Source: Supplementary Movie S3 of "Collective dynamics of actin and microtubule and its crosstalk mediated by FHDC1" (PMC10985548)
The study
The authors use live imaging of the cell cortex in RBL-2H3 cells (a rat tumour mast-cell line) to study how the actin and microtubule networks behave collectively and whether they influence each other, with attention to formins, a family of actin nucleators.

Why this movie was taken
To follow three proteins at the cortex of one living cell. The cell co-expresses GFP-α-tubulin (microtubules), mCherry-FHDC1 (a formin) and iRFP-N-WASP (an Arp2/3 activator). No drug or knockdown is mentioned. Cells were generally sensitised with IgE and stimulated with antigen (DNP-BSA) before or during imaging at 37°C; the timing for this cell is not given. TIRF microscopy shows only the thin layer next to the glass. Four panels, left to right: tubulin, FHDC1 and N-WASP in inverted greyscale (darker means more signal), then the merge (tubulin green, FHDC1 red, N-WASP blue). One frame per second, printed clock 0 to 120 s, played at 20× real time. Scale bar 10 µm.

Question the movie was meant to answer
How does each of the three signals change over time at the cortex, and how do they relate to one another in space and time?

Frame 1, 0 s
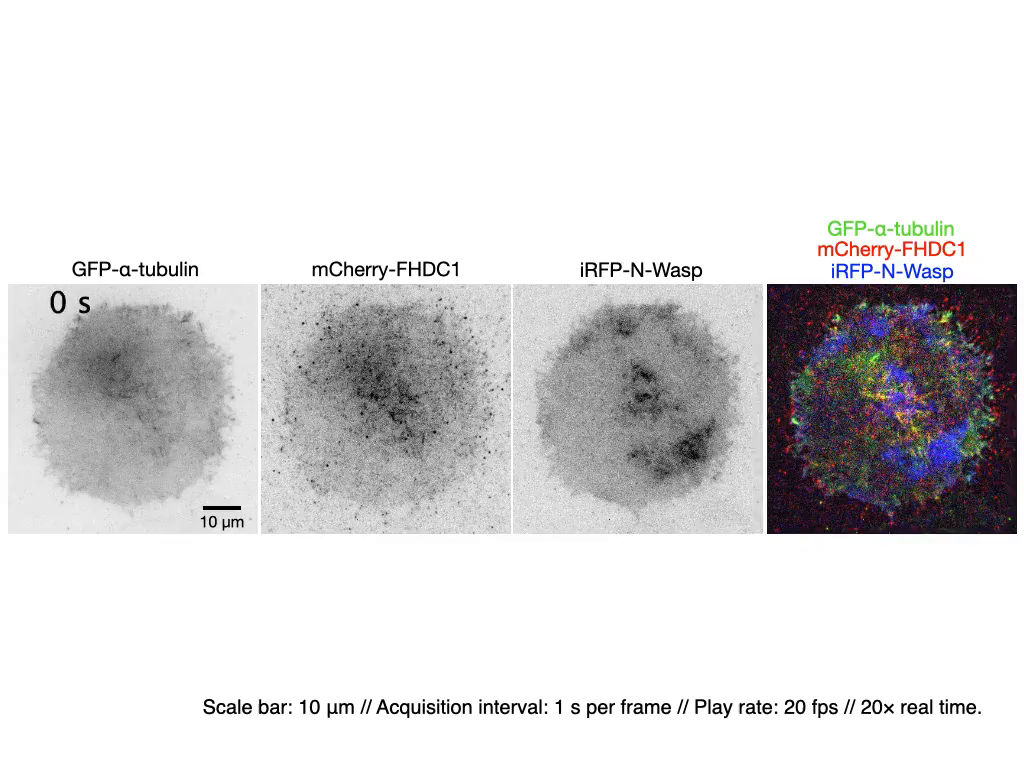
This flat, spread mast cell has a cortex where two polymer networks meet. N-WASP, when activated by Cdc42 and phosphoinositides, switches on Arp2/3 to build branched actin. Formins instead nucleate unbranched filaments, and FHDC1 (also called INF1) is unusual in that other work shows it binds microtubules directly, making it a candidate link between the networks. In antigen-stimulated RBL cells, Cdc42, N-WASP and actin are known to assemble in travelling waves or pulses lasting tens of seconds. The movie asks whether FHDC1 and microtubules share that rhythm, and with what timing.

At this moment N-WASP is already recruited unevenly, in a large patch near one margin, a cluster at the cell centre and weaker areas near the opposite edge, so actin assembly is probably switched on only locally. FHDC1 sits in puncta and short streaks concentrated in the central region, some overlapping tubulin in the merge, as expected if it is on microtubules; similar specks outside the cell mean not every spot is cellular. Tubulin is mostly diffuse, including unpolymerised subunits, with faint fibres densest off-centre, perhaps near the organising centre. The strongest N-WASP patch has little FHDC1, hinting at separate territories, but one frame cannot distinguish waves from stable patches.

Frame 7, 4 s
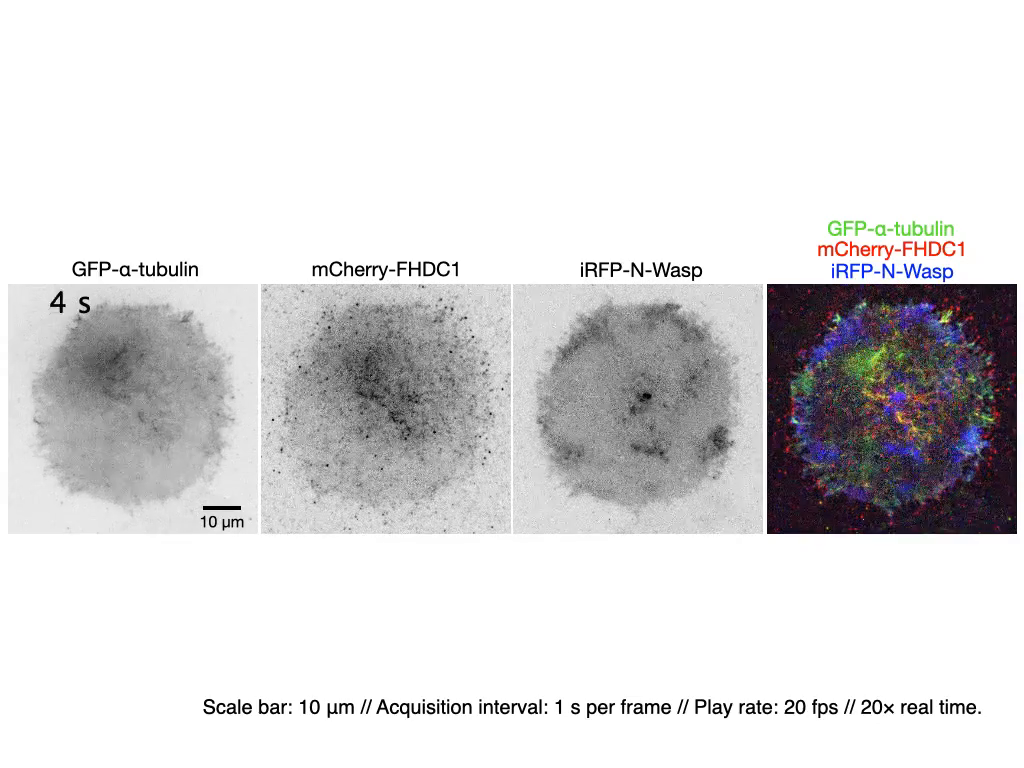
N-WASP recruitment is being rebuilt across the cortex within seconds, so the patches seen at the start were not stable domains. The large patch near one margin breaks up from its inner side: one part shrinks to a thin band, while the other persists closer to the cell edge. The central cluster loses its scattered parts and is left as a compact focus, and N-WASP rises along the opposite margin. A shift of a few micrometres in 4 s is faster than actin filaments usually elongate, so N-WASP is probably binding and leaving the membrane in sequence as Cdc42 and lipid signals change, rather than being carried along. This fits a travelling wave, but repetition has not yet been seen.

FHDC1 changes far less: its central streaks persist and still partly overlap tubulin while N-WASP leaves nearby. Tubulin becomes modestly stronger in its dense off-centre region, perhaps because microtubules lie closer to the glass. Neither signal shows a clear wave yet, though a slower or delayed response remains possible.

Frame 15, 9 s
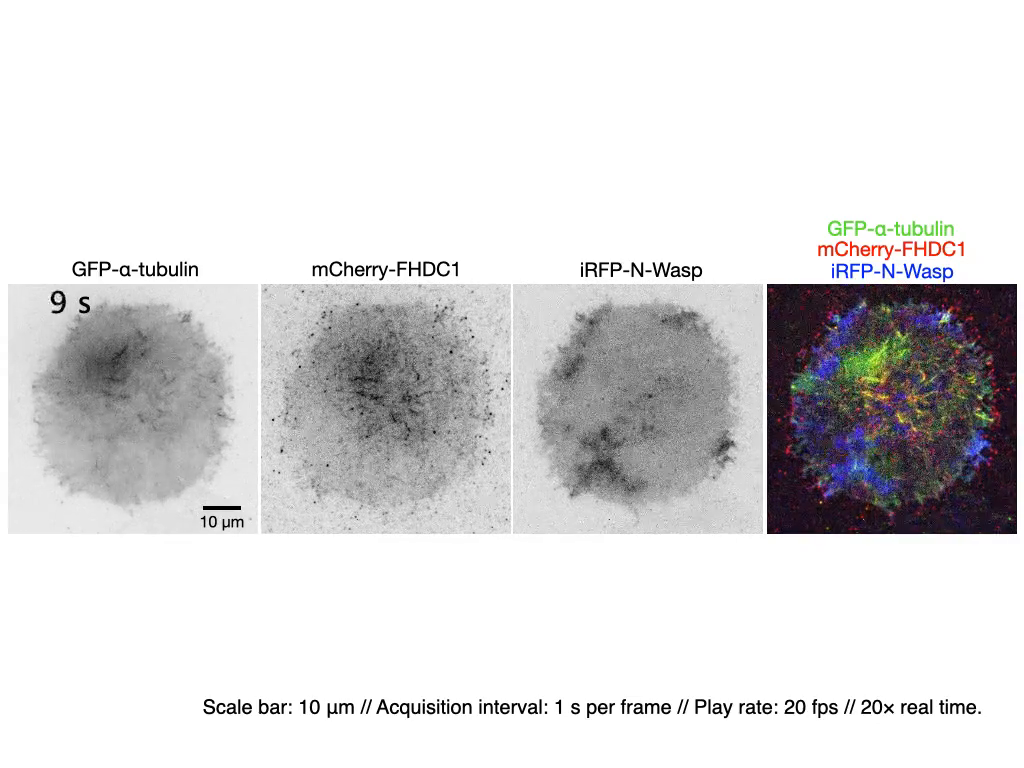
N-WASP recruitment now passes between neighbouring parts of the cortex, strengthening the case for a travelling wave. A compact patch forms near the margin by 6 s, loosens, and by 9 s gives way to a broad, branched zone reaching inward and along the edge. That spread covers several micrometres in about 3 s, so new membrane is probably being switched on next to old, by local positive feedback followed by delayed inhibition. Meanwhile the central focus fades into scattered puncta, and the patch on the opposite margin shrinks to a narrow remnant.

As N-WASP leaves the centre, FHDC1 there resolves into more distinct, roughly radial streaks, many overlapping tubulin, consistent with formin on microtubules. Tubulin fibres also sharpen in the dense off-centre region. The new N-WASP zone has little of either. This hints at opposite timing, but fixed territories, or microtubules moving closer to the glass, could look the same until a full cycle is seen.

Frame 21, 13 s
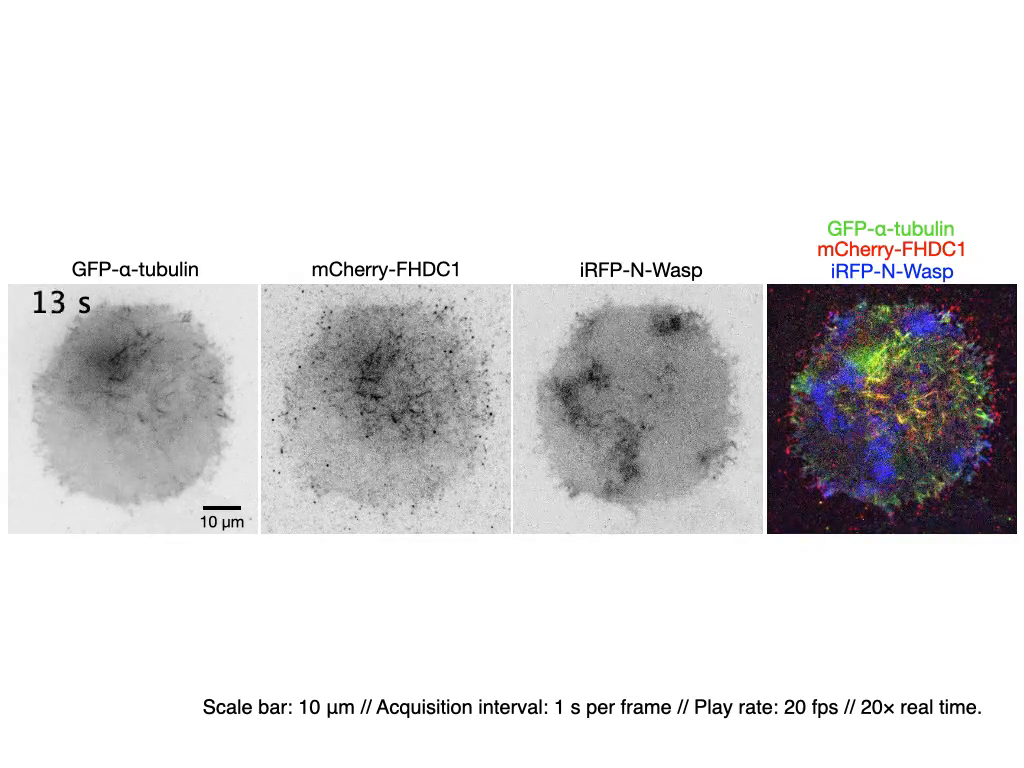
N-WASP recruitment is now organised as a curved front, as expected of an excitable wave whose newly active edge leaves recovering cortex behind. The branched zone first condenses at 10 s. By 11-12 s it connects with an arc along the neighbouring margin, curving around cortex with little N-WASP, and by 13 s the arc has broken into two zones. The inner zone has shifted about 5 µm in 3 s from the earlier patch, roughly 1.5-2 µm/s, while its old position clears. Inhibition, perhaps from newly built actin or lipid turnover, probably shuts off the cortex behind the front, though actin is not imaged here. A separate marginal patch compacts and strengthens as the one on the opposite side weakens, so several sites are active at once.

FHDC1 streaks become clearer in the centre and beside the dense tubulin region, still overlapping many microtubules. N-WASP overlaps the inner edge of this region at 11-12 s without displacing its fibres, so segregation is not strict. On the flank under the arc, tubulin rose until about 8 s and has started to fall now that N-WASP is strong. This fits a sequence in which microtubules come first and leave as N-WASP builds, but one passage cannot prove a cycle.

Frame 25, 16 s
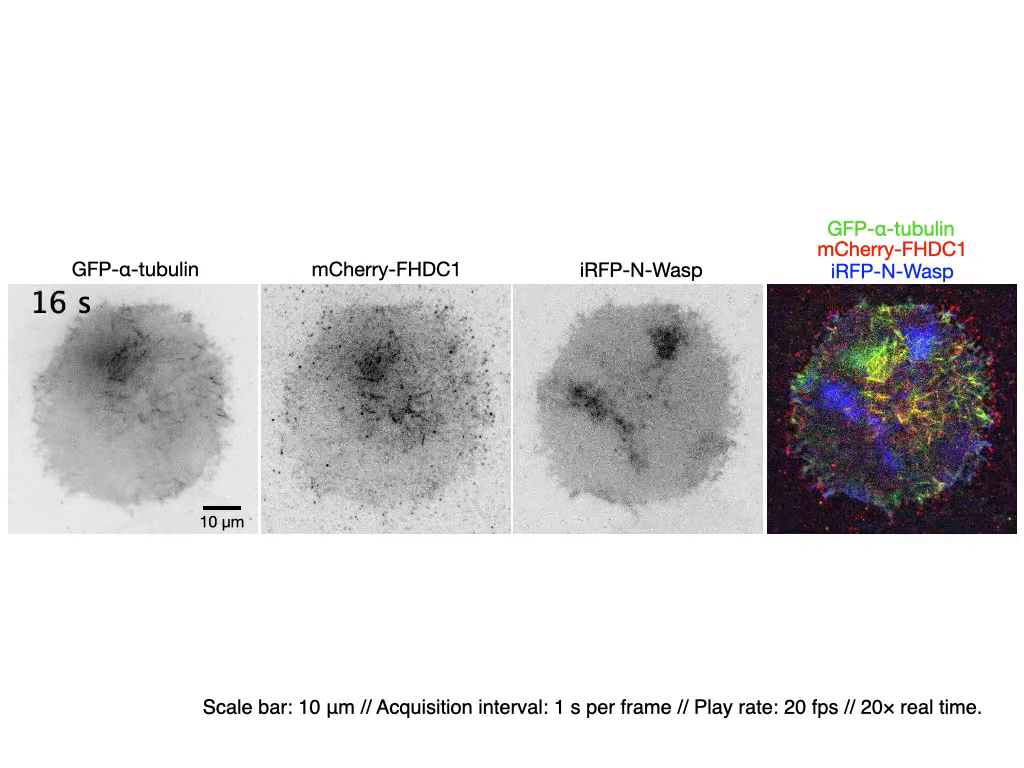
N-WASP recruitment is consolidating into one narrow front that is moving off the margin toward the cell interior. The two zones separated at 13 s reconnect by 15 s. By 16 s they form a slanting band with recently active cortex cleared behind it, mainly by loss on the marginal side. Neighbouring membrane probably fires while the older, still refractory side shuts down, thinning the active strip. Independently, the other marginal patch enlarges, strengthens and shifts inward by about 4-5 µm in 3 s, again too fast for ordinary filament growth. The weak patch at the opposite edge fades into a diffuse trace, so sites across the cell are out of step.

Microtubules and FHDC1 respond locally rather than across the cell. Under the outer part of the band, tubulin and FHDC1 both dim between 12 and 16 s, although few distinct fibres lay there to begin with. In the centre, which the band only skirts, FHDC1 streaks and microtubules instead strengthen. The moving patch overlaps fibres that are still visible at 16 s, so any loss there has yet to follow. The newly cleared cortex has not regained either signal, which may simply take longer than these few seconds.

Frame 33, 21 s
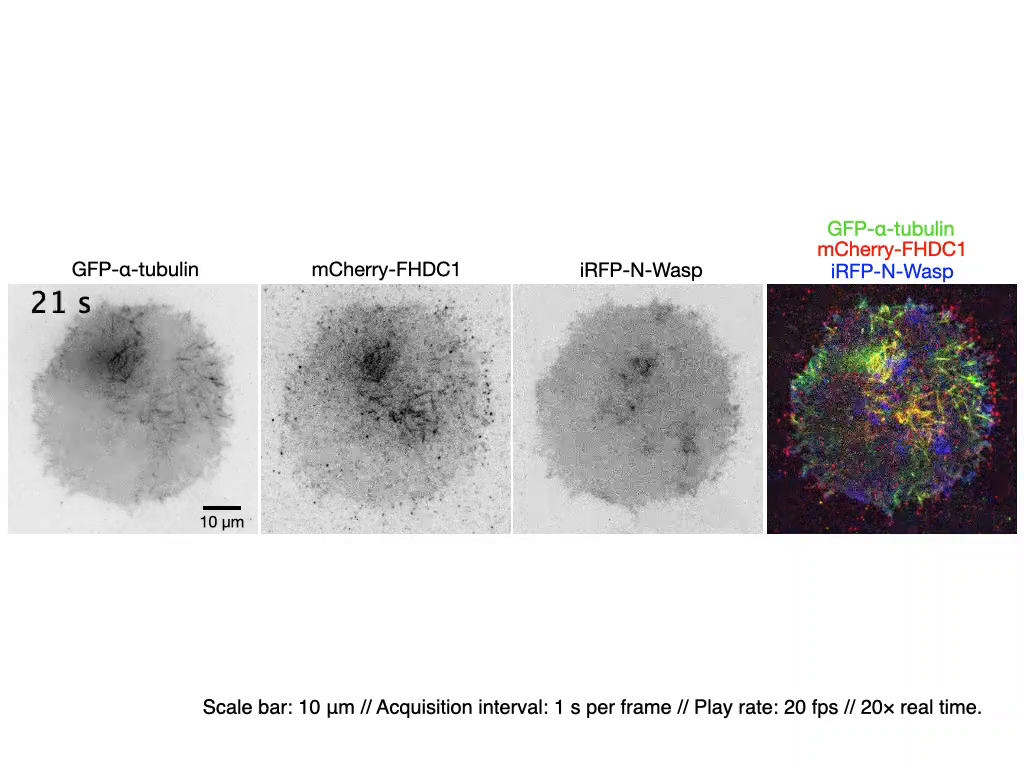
N-WASP recruitment is collapsing toward the cell interior, leaving the cortex with the least N-WASP seen so far. The slanting band breaks into foci nearer the centre by 18 s, which then fade. The other patch thins, trails inward and has largely left its old position by 20 s. Both fronts probably run into refractory membrane or lose Cdc42 and lipid support as they converge. By 21 s a small focus sits beside the dense microtubules, in the central region that held N-WASP at the start. This could be a first return after about 20 s, but one recurrence does not establish a period. Near the opposite margin, small foci give way to a weak zone farther inside.

The fibres overlapped by the moving patch at 16 s are now lost: tubulin there falls through 17-21 s and fibre contrast roughly halves, a clear local loss that begins near the N-WASP peak and outlasts it. In the centre, with little N-WASP, FHDC1 streaks darken and sharpen on microtubules. On the flank swept by the band, FHDC1 begins to regain its earlier level by 20-21 s, while tubulin is only just turning upward. Loss and recovery are therefore local and follow the front, although microtubules moving closer to the glass could contribute.

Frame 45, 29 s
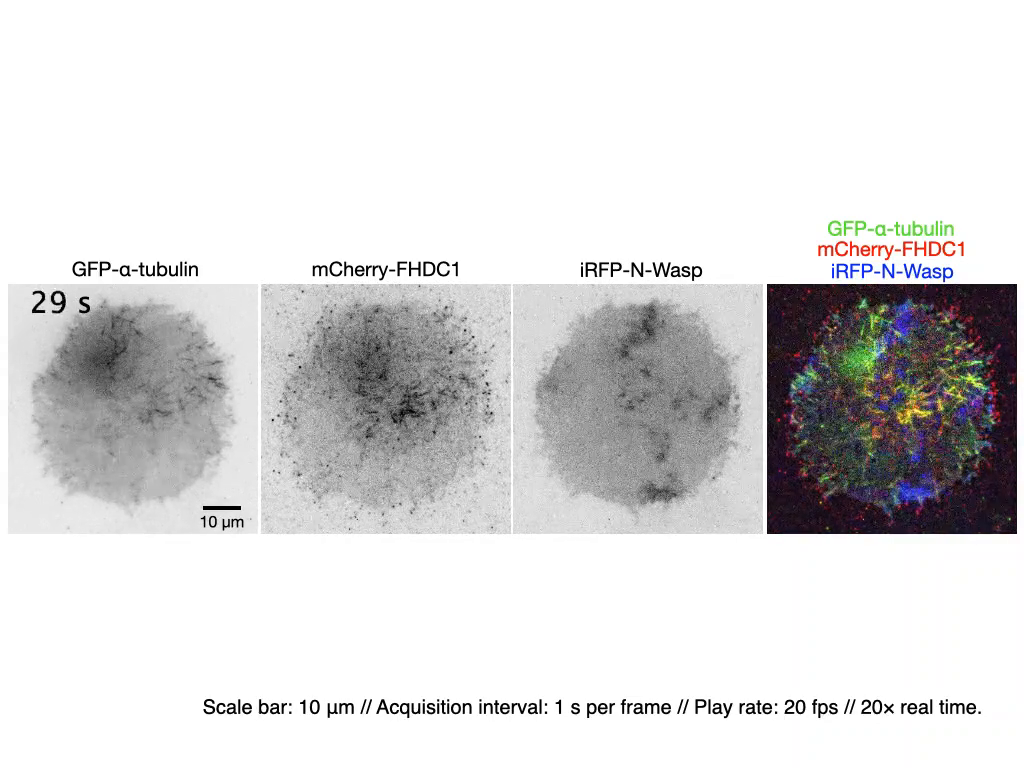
The cortex is now firing a new round of N-WASP recruitment, so the lull at 21 s was a recovery phase. The weak zone inside the margin forms separate foci by 24 s, and a second later N-WASP fills a band roughly 20 µm long. Joining this fast suggests that recovered membrane fires almost together, rather than one front crawling along. By 27 s the band extends to the cell edge, and by 29 s its inner part breaks up, leaving a marginal patch; this sweep runs outward, unlike the last. Another patch holds on a neighbouring margin from 24 s.

The focus beside the dense microtubules first enlarges, then fades as N-WASP appears toward the nearby margin. At that margin FHDC1 is highest at about 23 s and tubulin at about 25 s, before N-WASP is strong; both then decline as it builds to 29 s. So the local order is microtubules and formin first, N-WASP next, then loss, probably as microtubules shorten or leave the cortex. On the flank swept by the first front, tubulin has meanwhile climbed back from its low at 18 s, a rebound of about 10 s that argues against fixed territories. FHDC1 streaks strengthen in the centre, where N-WASP is still sparse.

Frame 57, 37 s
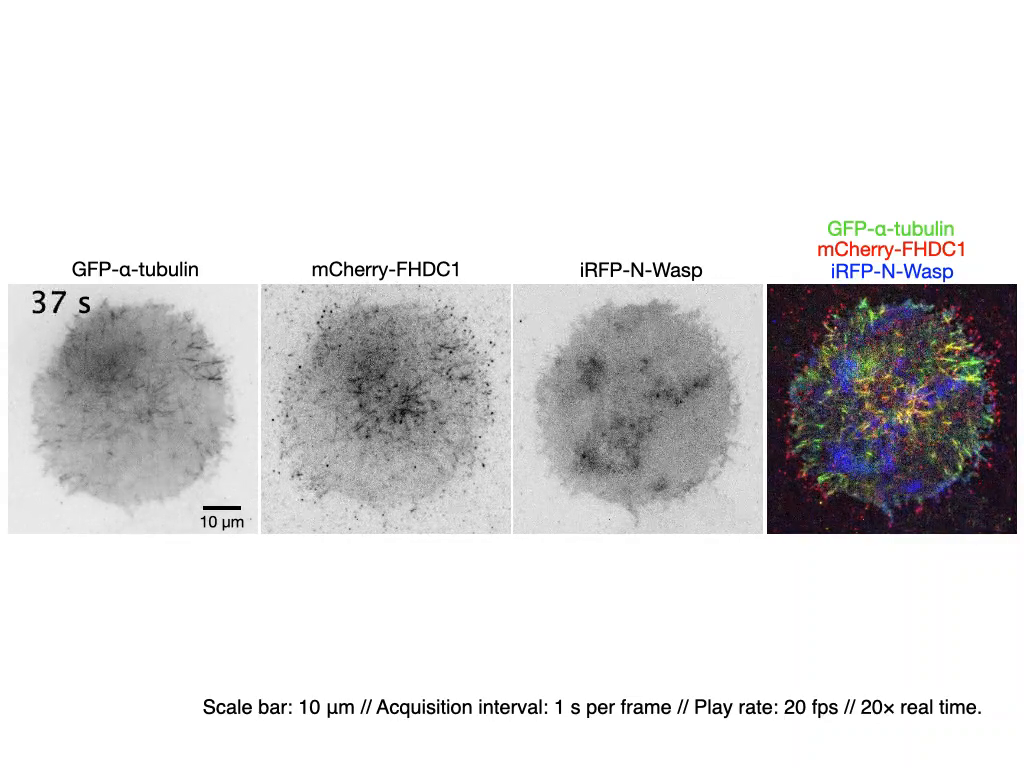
N-WASP recruitment now crosses the outer part of the dense microtubule region, whose edge it had only overlapped before, so that region is not permanently closed to it. The patch at the nearby margin becomes a compact bar by 32-33 s, then dissolves as foci appear farther along. By 37 s it has been replaced by a patch beside the tubulin-dense area, a shift of roughly 15-20 µm in 8 s. Relay of activation along the membrane remains the best explanation. Tubulin fibres that lay along this path at 29 s blur as N-WASP passes, probably because microtubules shorten or lift from the cortex, and tubulin in the dense region starts to fall.

The other marginal patch thins into a chain reaching the edge of the central FHDC1 streaks, which are near their strongest. After 34 s, N-WASP rapidly fills a separate zone nearly 20 µm wide, suggesting near-synchronous firing of recovered cortex. That zone holds weak signals, but tubulin and FHDC1 had both been creeping up there until about 33 s and turn down as N-WASP rises. FHDC1 and tubulin have also returned to the flank swept by the first front, so both signals do cycle locally, gaining before N-WASP and falling with it.

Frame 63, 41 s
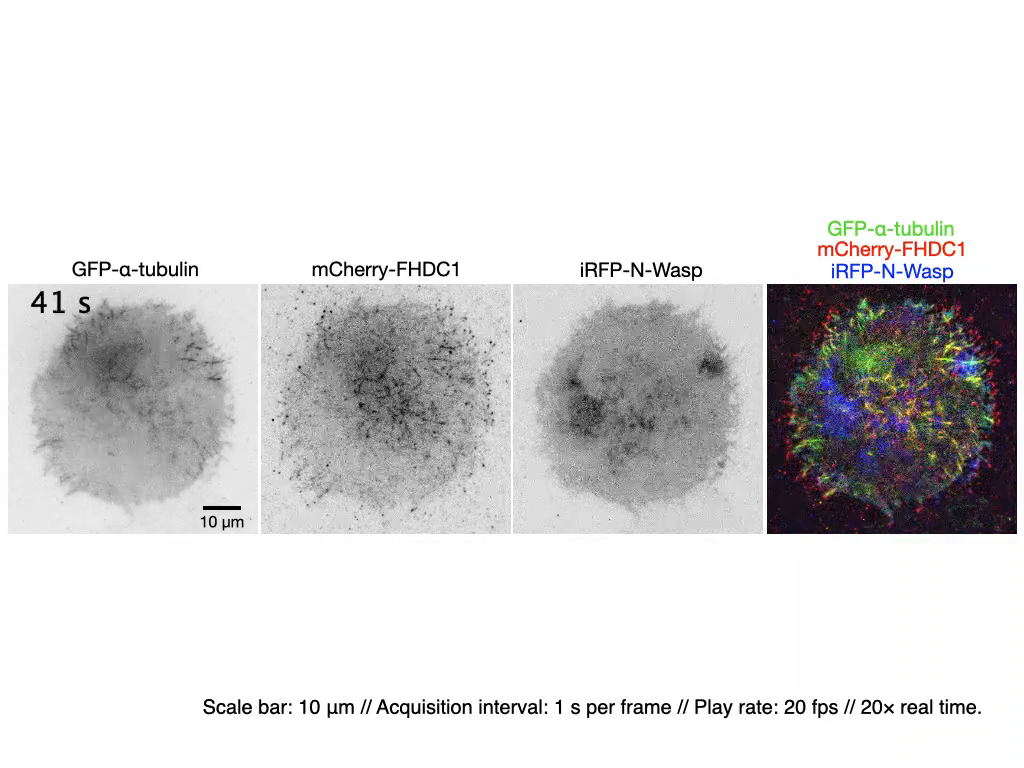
N-WASP recruitment reaches a cell-wide high at about 39 s, splitting and merging between neighbouring fronts as excitable waves do. The broad zone hollows into a ring by 38 s, probably because its earliest-active interior becomes refractory first, then breaks apart. The patch beside the dense microtubules spreads toward the margin, and by 41 s the strongest N-WASP lies between these two former sites, with most of the broad zone cleared. On the other side, the chain divides: its outer end becomes a compact marginal patch by 40-41 s, while its inner part breaks into foci that fade.

Microtubules and FHDC1 now fall over much of the cell. The central starburst dims from about 36 s as N-WASP foci scatter through it, so the central FHDC1 is less fixed than it seemed and even sparse recruitment can precede its loss. Under the former ring and beside the dense region, tubulin is still falling at 41 s although N-WASP has largely moved on, so loss outlasts the patch. Only the margin that N-WASP left by about 34-35 s shows recovery: FHDC1 there has regained most of its drop, while tubulin has barely turned upward and its fibres remain indistinct.

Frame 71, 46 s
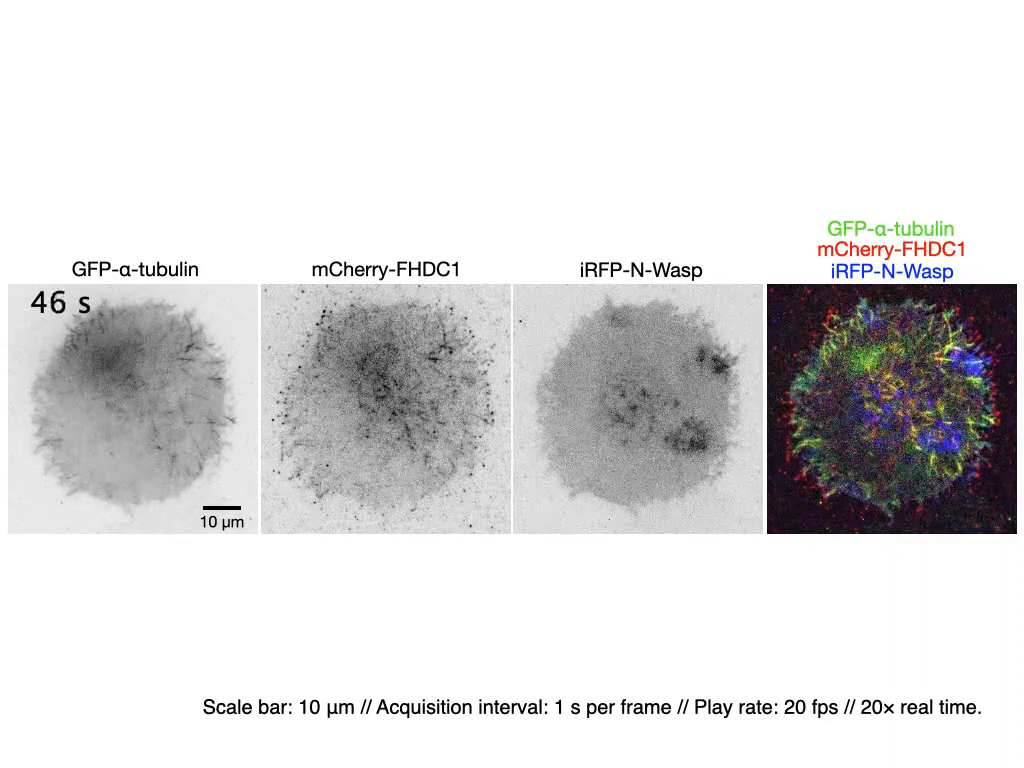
N-WASP recruitment shuts down on one flank of the cell and restarts across the centre, showing again that cortical regions fire out of step. The large patch beside the dense microtubules shrinks from its marginal side, becomes a narrow inward strip by 43-44 s, and is gone by 45 s, leaving scattered central foci. Inhibition probably follows the front inward, as in the collapse before 21 s. From about 44 s a new zone builds on the opposite flank, some 25 µm away, and is strong by 46 s. It probably ignites locally in recovered membrane, although the central foci could have relayed activity. The other marginal patch strengthens until about 44 s, then begins to split.

FHDC1 streaks and microtubules were building in the new zone until about 42-43 s, before N-WASP became strong there. As it peaks at 46 s, tubulin has already lost about half of its eventual fall, while FHDC1 streaks still border and partly overlap the zone. Microtubule loss therefore runs alongside the N-WASP rise rather than waiting for it to finish. The vacated flank shows no clear FHDC1 or tubulin rebound yet, but tubulin strengthens modestly in its dense region, where N-WASP has been low for several seconds.

